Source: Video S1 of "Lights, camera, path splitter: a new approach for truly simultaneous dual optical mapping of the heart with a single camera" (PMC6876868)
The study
The authors build an optical mapping system in which an image splitter sends the emissions of a voltage dye and a calcium dye to two sides of one camera sensor, and test it on isolated, perfused rat and piglet hearts.

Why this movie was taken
It is an example voltage recording from an excised adult Sprague-Dawley rat heart, Langendorff-perfused, given blebbistatin to reduce motion, and stained with RH237 (transmembrane voltage) and Rhod2 (intracellular calcium). The ventricle is electrically paced every 250 ms through an electrode on its surface. This single panel is the voltage channel; calcium, recorded at the same time, is in another movie. Colour is overlaid on a grey image of the heart; no colour scale is given. Images were box blurred (15 × 15 pixels). The heart is about 2.5 cm from base to apex, with the posterior ventricle in view. No clock or scale bar is printed; rat hearts were typically recorded at 814 frames per second, but the rate for this movie is not stated.

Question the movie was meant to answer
Where and when does the voltage signal change across the heart surface during pacing?

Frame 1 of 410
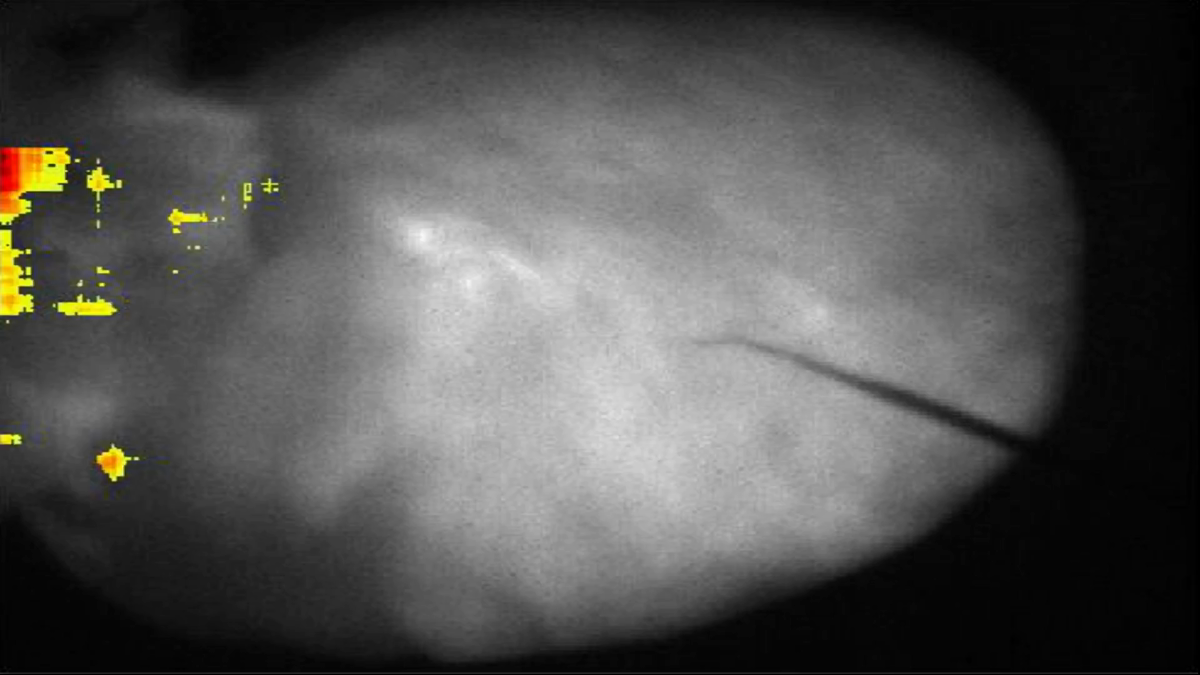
The ventricular muscle cells of this excised rat heart are at rest, between paced beats. The base, with the atrial and vessel remnants, lies at one end and the rounded apex at the other; the pacing electrode crosses the apical margin and ends near the middle of the posterior ventricle. Perfusion through the coronary arteries keeps the myocytes alive, and RH237 in their membranes reports voltage.

In working myocardium, a stimulus that brings cells to threshold opens sodium channels, and each myocyte depolarizes within a millisecond or two. Current passing through gap junctions then excites its neighbours, usually faster along the fibres than across them. Potassium currents repolarize the cells, quickly in rat, whose action potentials are short. Blebbistatin blocks myosin, so the heart can fire without contracting much. Pacing every 250 ms (240 beats per minute) tests where activation starts, how it spreads and how it recovers.

At this moment no overlay marks the ventricle, even around the electrode tip, which fits polarized cells awaiting a stimulus. The only marked signal is blocky and scattered over the dim basal tissue. Atrial activity could contribute, but normalized noise from weakly fluorescing tissue is more likely, so I would not read it as a wavefront.

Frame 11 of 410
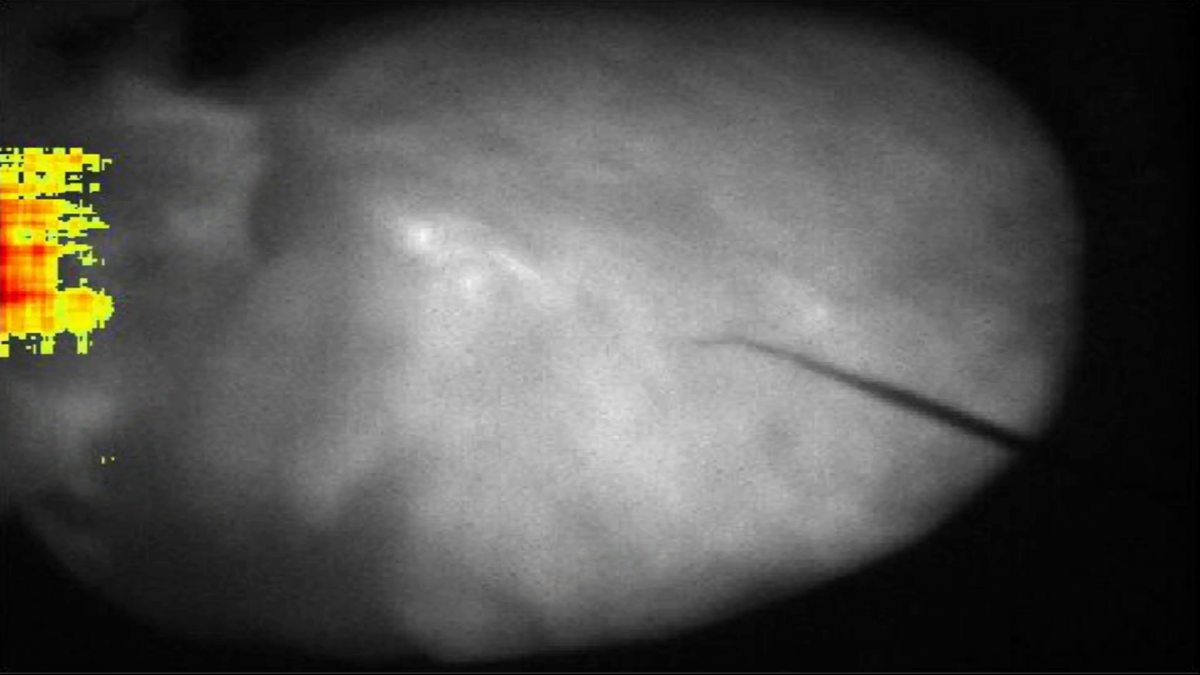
The ventricular myocytes stay at rest through this interval: no RH237 signal rises at the electrode tip or spreads across the posterior wall, so no paced beat has been captured yet. In resting rat ventricle, the inward-rectifier potassium current holds the membrane near -80 mV, while sodium channels that have recovered from inactivation stay closed but available. That is probably the state here, leaving the muscle ready for the next stimulus. A thin streak near one ventricular margin came and went without recruiting its neighbours, unlike a beat conducted through gap junctions.

At the base, the marked patches shrink, reappear and change place from frame to frame, with no consistent direction. An atrial action potential should sweep through the tissue in order and then repolarize, so this flicker strengthens the earlier reading of noise in dim tissue, although small atrial signals could be hidden within it.

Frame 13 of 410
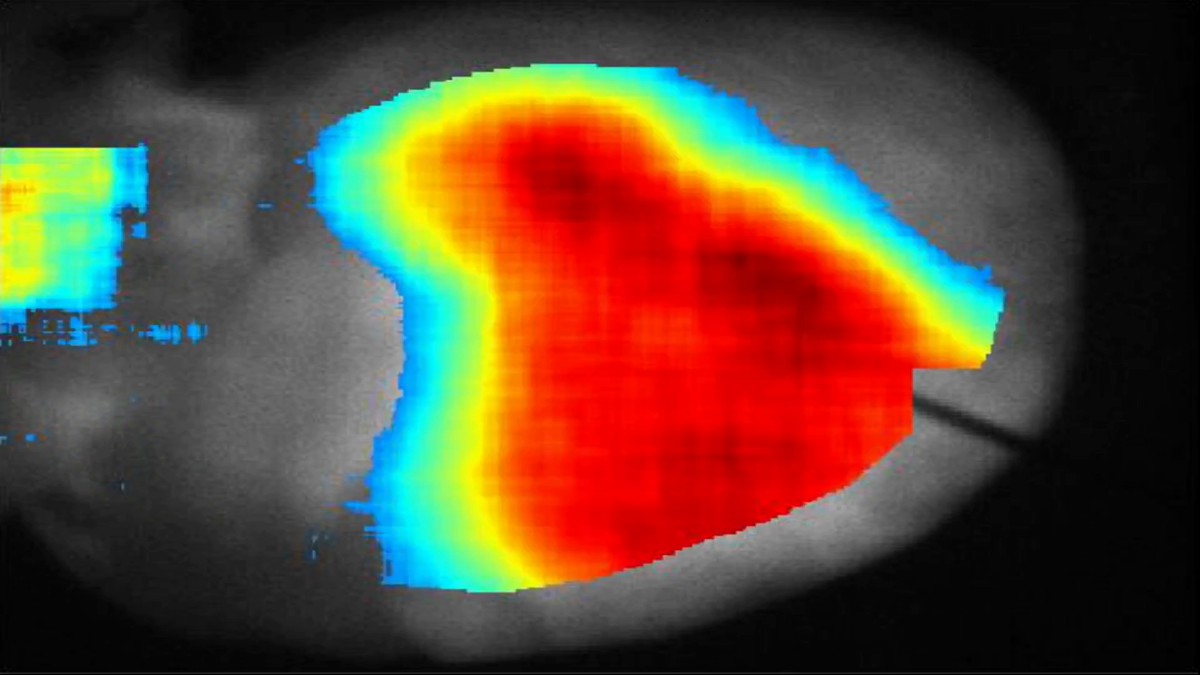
The pacing stimulus has now captured the ventricle, and an action potential is spreading through the posterior wall. The RH237 signal first rises in an oval centred on the electrode tip, then occupies most of the mid-ventricle one frame later. Myocytes beneath the tip probably reached threshold, opened their sodium channels and passed current through gap junctions to resting neighbours. The oval is nearly twice as long as wide, and its oblique long axis suggests faster conduction along the surface fibres than across them.

The signal falls off gradually toward the base and one lateral wall, where cells are probably still depolarizing or not yet excited; blur and activation at different depths also widen this border. The straight apical edges look like an analysis mask, so they do not show conduction block. I would not calculate speed, because the frame interval is unknown and each frame appears scaled to its own strongest signal: as the ventricle depolarizes, the cutoff falls to a smaller fraction of that maximum. The basal patch remains separate from the ventricular wave and shows no front of its own.

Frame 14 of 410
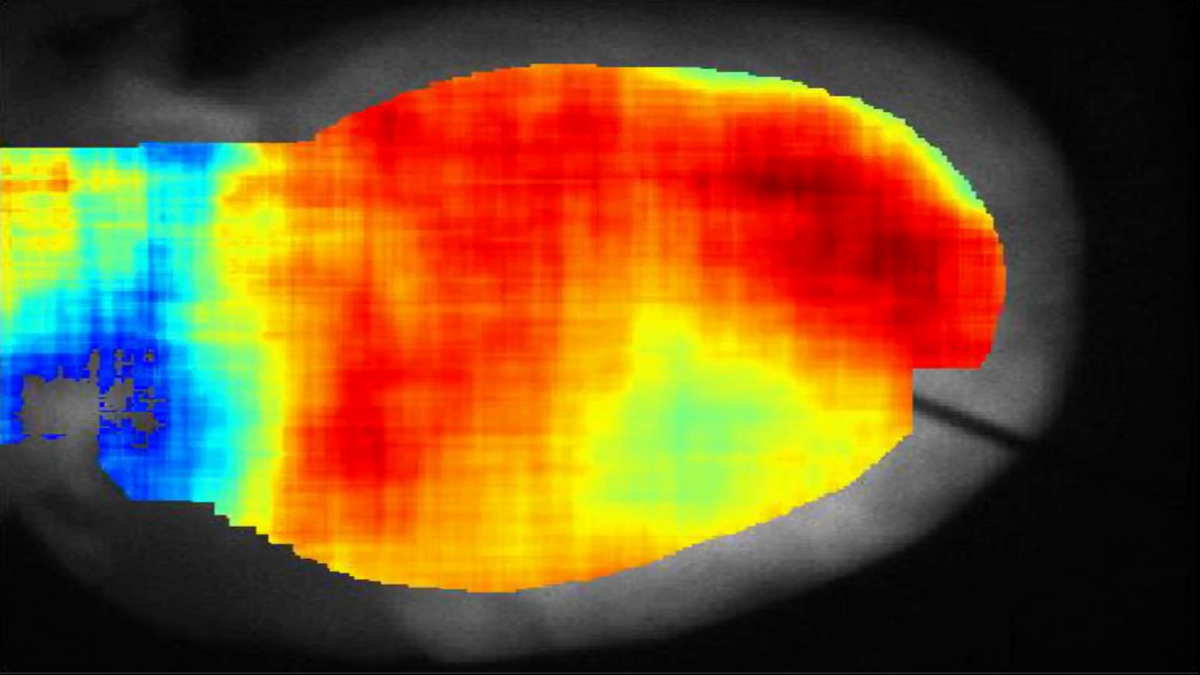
The paced action potential has now reached nearly all of the ventricular surface in view, while the muscle excited first may be starting to repolarize. RH237 signal has risen in the basal ventricle and along the lateral wall that lagged one frame ago, so those cells were awaiting the wave rather than blocked. Muscle at the electrode and in the lateral-apical wall beside it now ranks below its surroundings, and the strongest signal lies in the opposite lateral wall toward the apex, with another strong patch nearer the base.

Because each frame is scaled to its own maximum, this ranks regions but does not prove that voltage near the tip has fallen: the later regions may simply have reached a higher peak. Early recovery would still be plausible, since in rat ventricle the large transient outward potassium current starts repolarization soon after the upstroke.

Signal weakens across the atrioventricular junction, where fibrous tissue normally insulates atria from ventricles. The basal patch stays weak as the ventricular signal reaches its border, so I would not call it atrial excitation; blur could join the two.

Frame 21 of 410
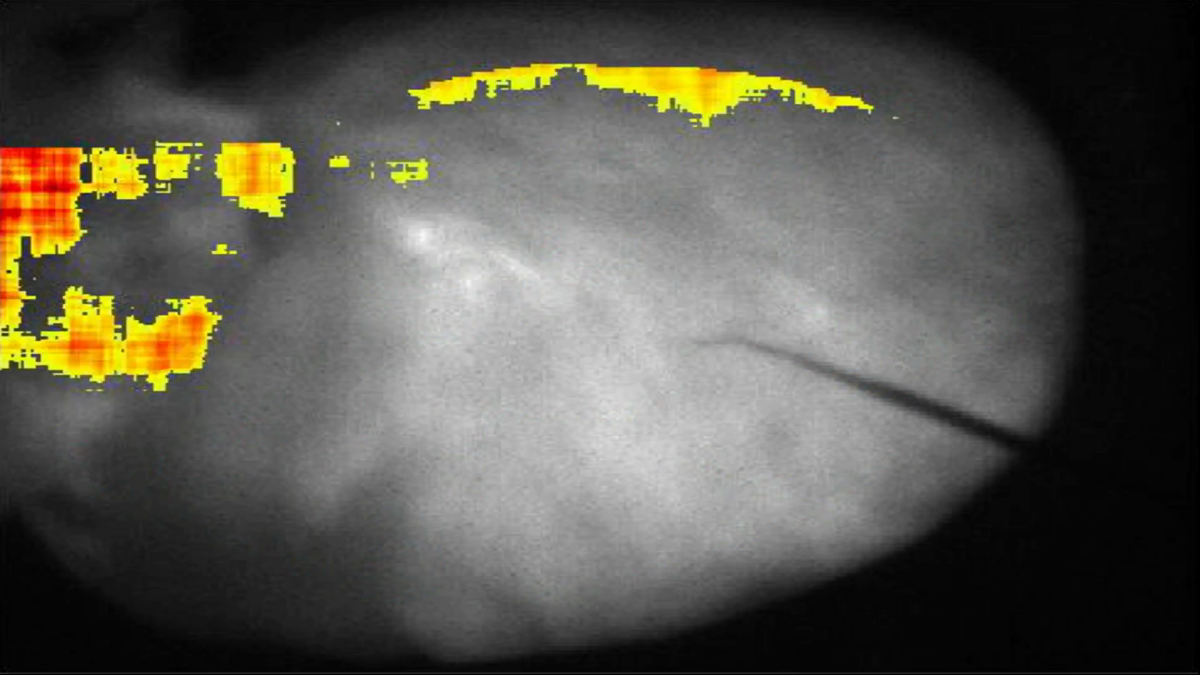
The ventricle is repolarizing, and recovery does not simply retrace excitation. RH237 signal first drops below cutoff in the lateral-apical wall beside the electrode, not at the tip that fired first, and the loss then spreads across the posterior wall toward the base and opposite lateral wall. Recovery takes several frames, whereas activation covered most of the ventricle in about two. The upstroke is driven by fast sodium current, whereas recovery waits for calcium channels to inactivate and outward potassium currents to return each myocyte to rest. Sodium channels can then probably recover for the next stimulus.

Midway through recovery the strongest signal is a band beside the atrioventricular junction, so the basal-most ventricle is probably among the last muscle to recover, although dim overlapping atrial tissue could contribute. By now most of the posterior wall is below cutoff. The remaining lateral rim may hold late-recovering cells, but edge motion could also produce it. Farther into the atrial region, scattered patches persist without a directed sweep, so noise remains likely there.

The cutoff appears at successively higher map levels as signal falls, again showing rescaling to each frame's maximum, so spatial order is more trustworthy than levels compared between frames.

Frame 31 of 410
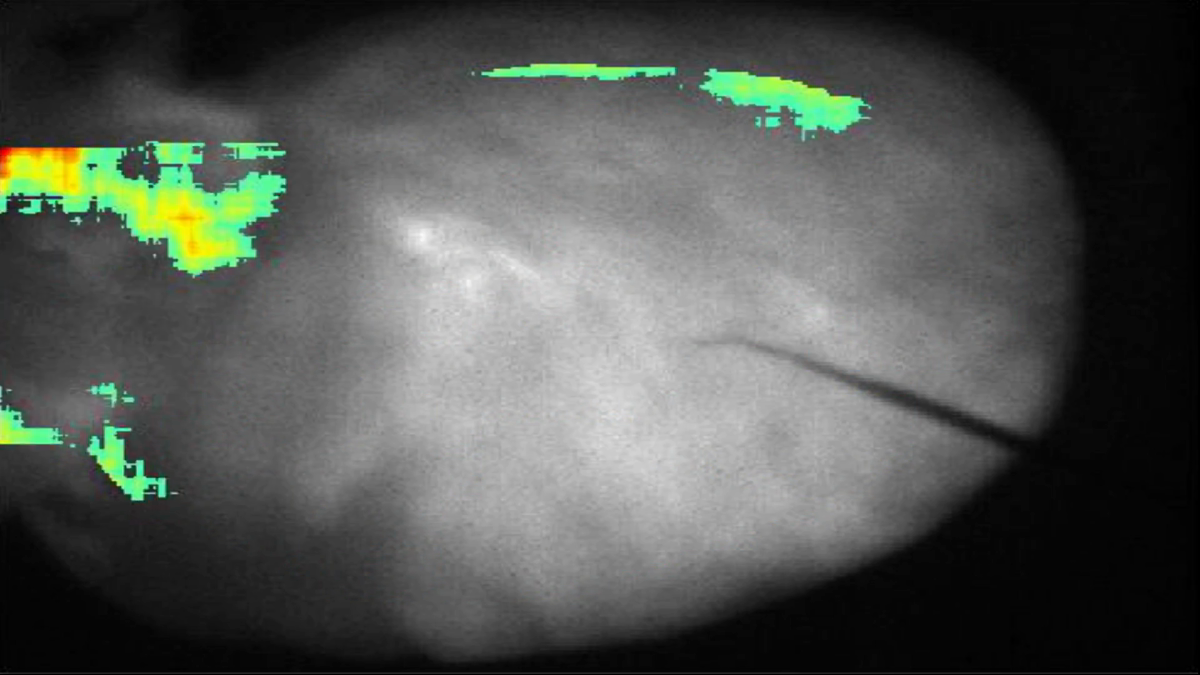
The atrial muscle has probably fired its own action potential while the ventricle rests. RH237 signal rises across the basal tissue within about two frames, strongest first on the side nearer the lateral rim, then toward the opposite side and the atrioventricular border. It fades over several frames in roughly the same order, leaving scattered patches. This coherent rise and ordered recovery is unlike the earlier flicker, so I would revise my noise reading for this interval, though motion in dim tissue could still contribute.

The signal stops near the atrioventricular junction, consistent with fibrous insulation. The impulse may have travelled backward from the paced ventricle through the AV node, whose slow conduction would delay it, or come independently from the sinus node. A fixed delay after later paced beats would favour the first.

Most of the ventricle stays unmarked, so no second ventricular beat follows. The lateral rim keeps flickering long after neighbouring muscle recovers, favouring edge motion or noise over late repolarization.

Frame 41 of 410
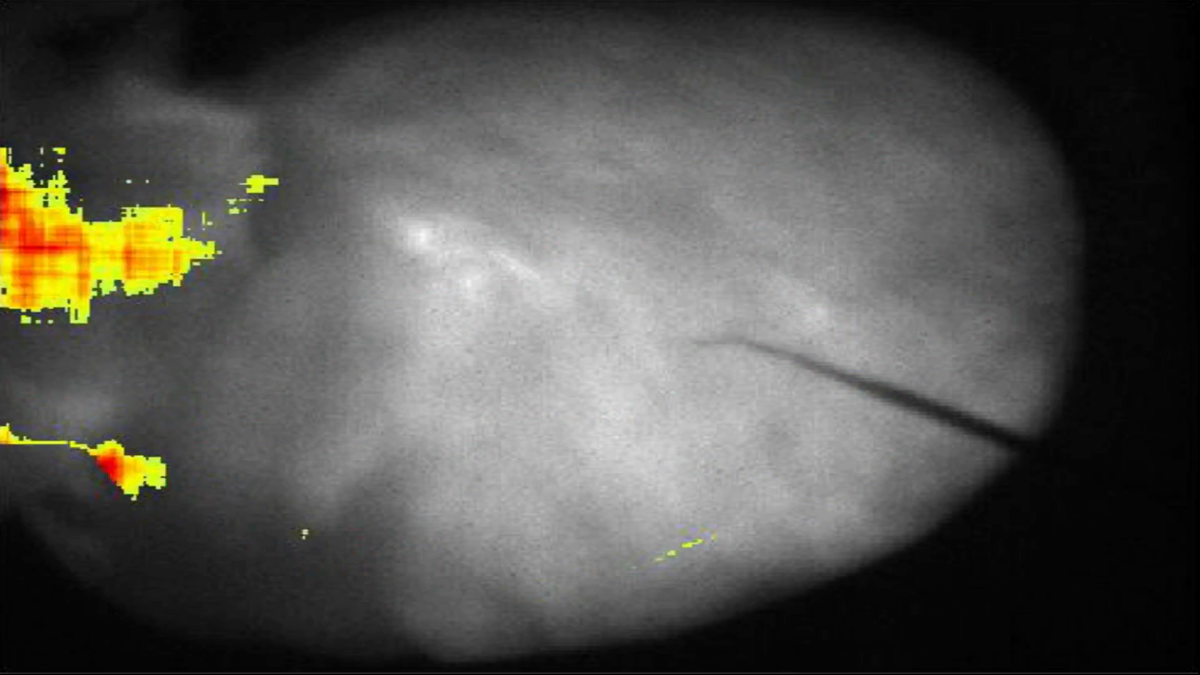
The ventricle stays in electrical diastole: its posterior wall shows no RH237 rise, either at the electrode tip or spreading from the base, so neither a paced nor a conducted atrial beat excites it. Rat action potentials are brief, so at a 250 ms cycle the myocytes spend much of each beat polarized. Meanwhile they are probably finishing calcium removal through SERCA and sodium-calcium exchange, which this voltage channel cannot show.

The lateral rim loses its last signal during this interval. Slow settling of residual contraction could explain that, since mechanical relaxation outlasts repolarization, but noise near the cutoff remains possible. A faint streak on the opposite margin recruits no neighbours.

In the base, strong patches jump between the two sides, vanishing and returning without a travelling front. This does not look like a second atrial beat. With probable frame-by-frame rescaling, even small fluctuations can look strong, so the earlier atrial reading rests on its ordered spread, not its intensity.

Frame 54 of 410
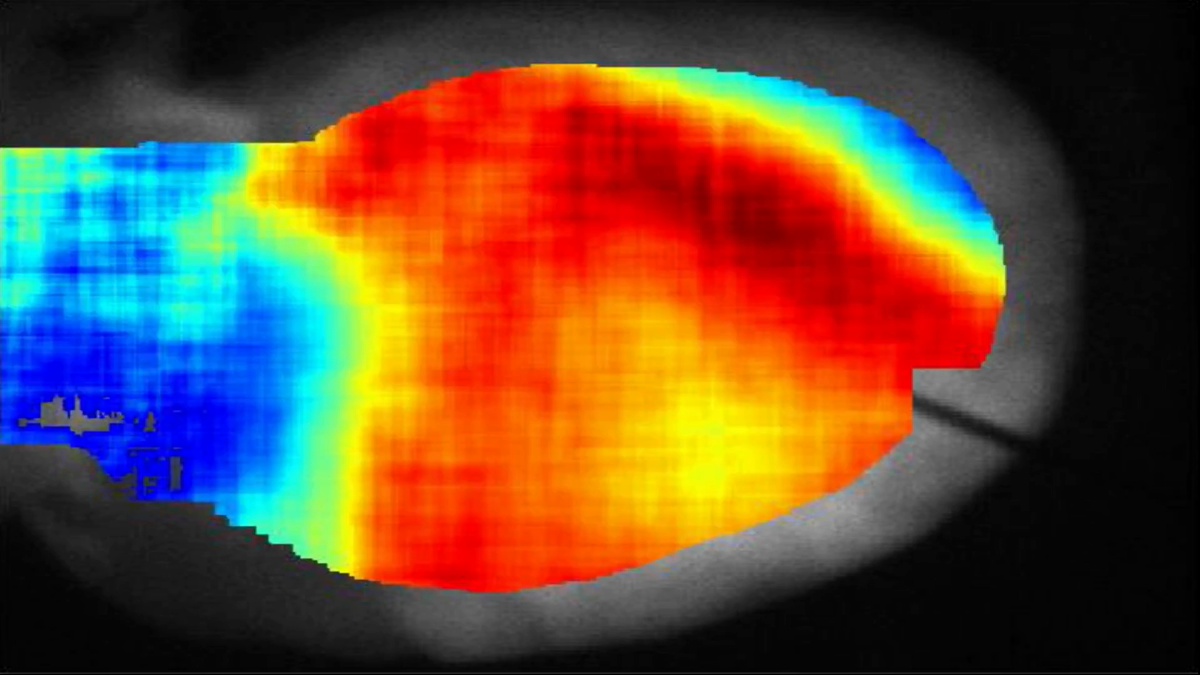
The ventricle has fired its second paced action potential: the posterior wall goes from rest to almost wholly depolarized within about two frames. A speck of RH237 signal beside the electrode tip just before is probably the first captured myocytes; it is barely above noise here, but the paired calcium recording already shows an oval around the tip at that frame. The beats begin about 40 frames apart, so if each 250 ms stimulus captures, one frame spans roughly 6 ms. This fits fast sodium-driven conduction, which typically crosses a rat ventricle in about 10 ms.

The strongest signal forms a band toward one lateral wall. Its far apical margin is still low, probably because the wave arrives there late, though edge motion could contribute. Muscle near the electrode, toward the opposite lateral wall, ranks at an intermediate level. That may be early repolarization by transient outward potassium current, as considered for the first beat, but scaling to each frame's maximum means a fall has not been shown.

The atria stay low, with a graded border at the junction, so the ventricle fires without simultaneous atrial excitation. The preceding basal flicker had no ordered sweep. A delayed atrial rise next would support backward AV conduction.

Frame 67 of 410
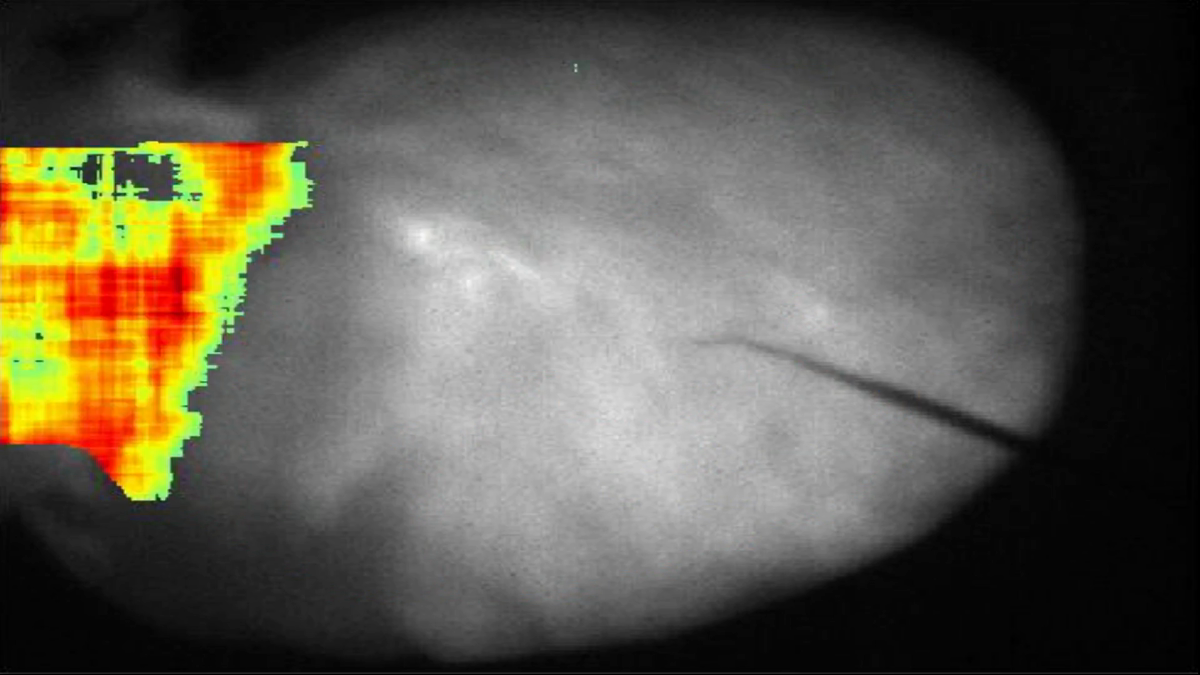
The atria have fired again after the second paced beat, strengthening the case for backward conduction from the ventricle. RH237 signal rises first in the basal tissue on the lateral-rim side, and the peak shifts to the opposite side about two frames later, the same order as before. The rise begins ten frames after ventricular capture, or about 60 ms if each frame is near 6 ms, and the same delay followed the first beat. The slow, calcium-current-dependent AV node could impose it. A sinus rhythm close to the paced rate could mimic it, so more beats are needed. Atrial recovery has begun, with gaps where excitation started, while much of the tissue remains marked.

The ventricle had already repolarized from the lateral-apical wall beside the electrode toward the base and opposite lateral wall, much as in the first beat. The far apical margin, low at first, then became one of the strongest areas and stayed marked late, which favours delayed activation there, though edge motion may prolong the rim. The ventricle now rests, with no returning wave.

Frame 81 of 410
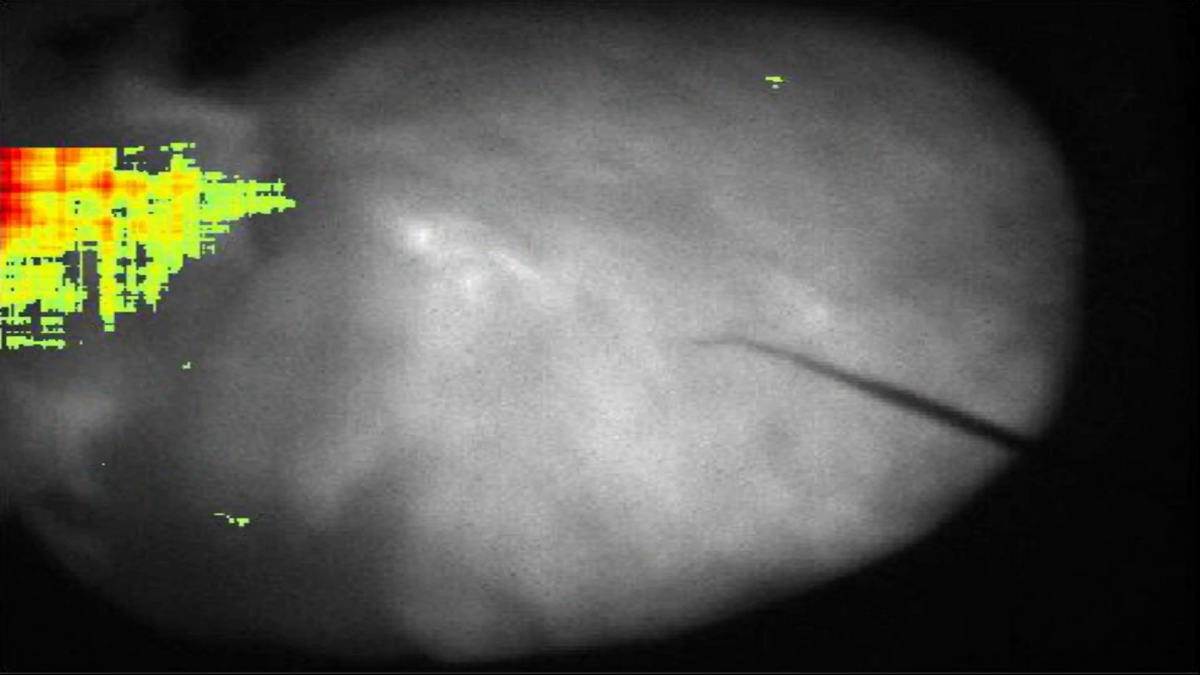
The atria are repolarizing and the ventricle stays at rest. RH237 signal clears first from the junctional part of the lateral-rim side, where atrial excitation began, while the opposite side stays strong for several more frames before it too falls below cutoff. This roughly follows activation order, although a middle patch outlasts both sides. Loss over about nine frames (near 55 ms, if each is 6 ms) fits short rat atrial action potentials, probably ended by transient outward and ultrarapid potassium currents. Atrial motion in dim tissue may blur the sequence.

The basal signal then returns, but it changes shape within two frames without an ordered front, so I read it as rescaled noise rather than another atrial beat.

No wave enters the ventricle from the base. If the atrial beat came backward through the AV node, that node was probably still refractory, preventing an echo beat. Brief specks at the ventricular margins recruit no neighbours, so the muscle remains polarized, presumably excitable for the next stimulus.

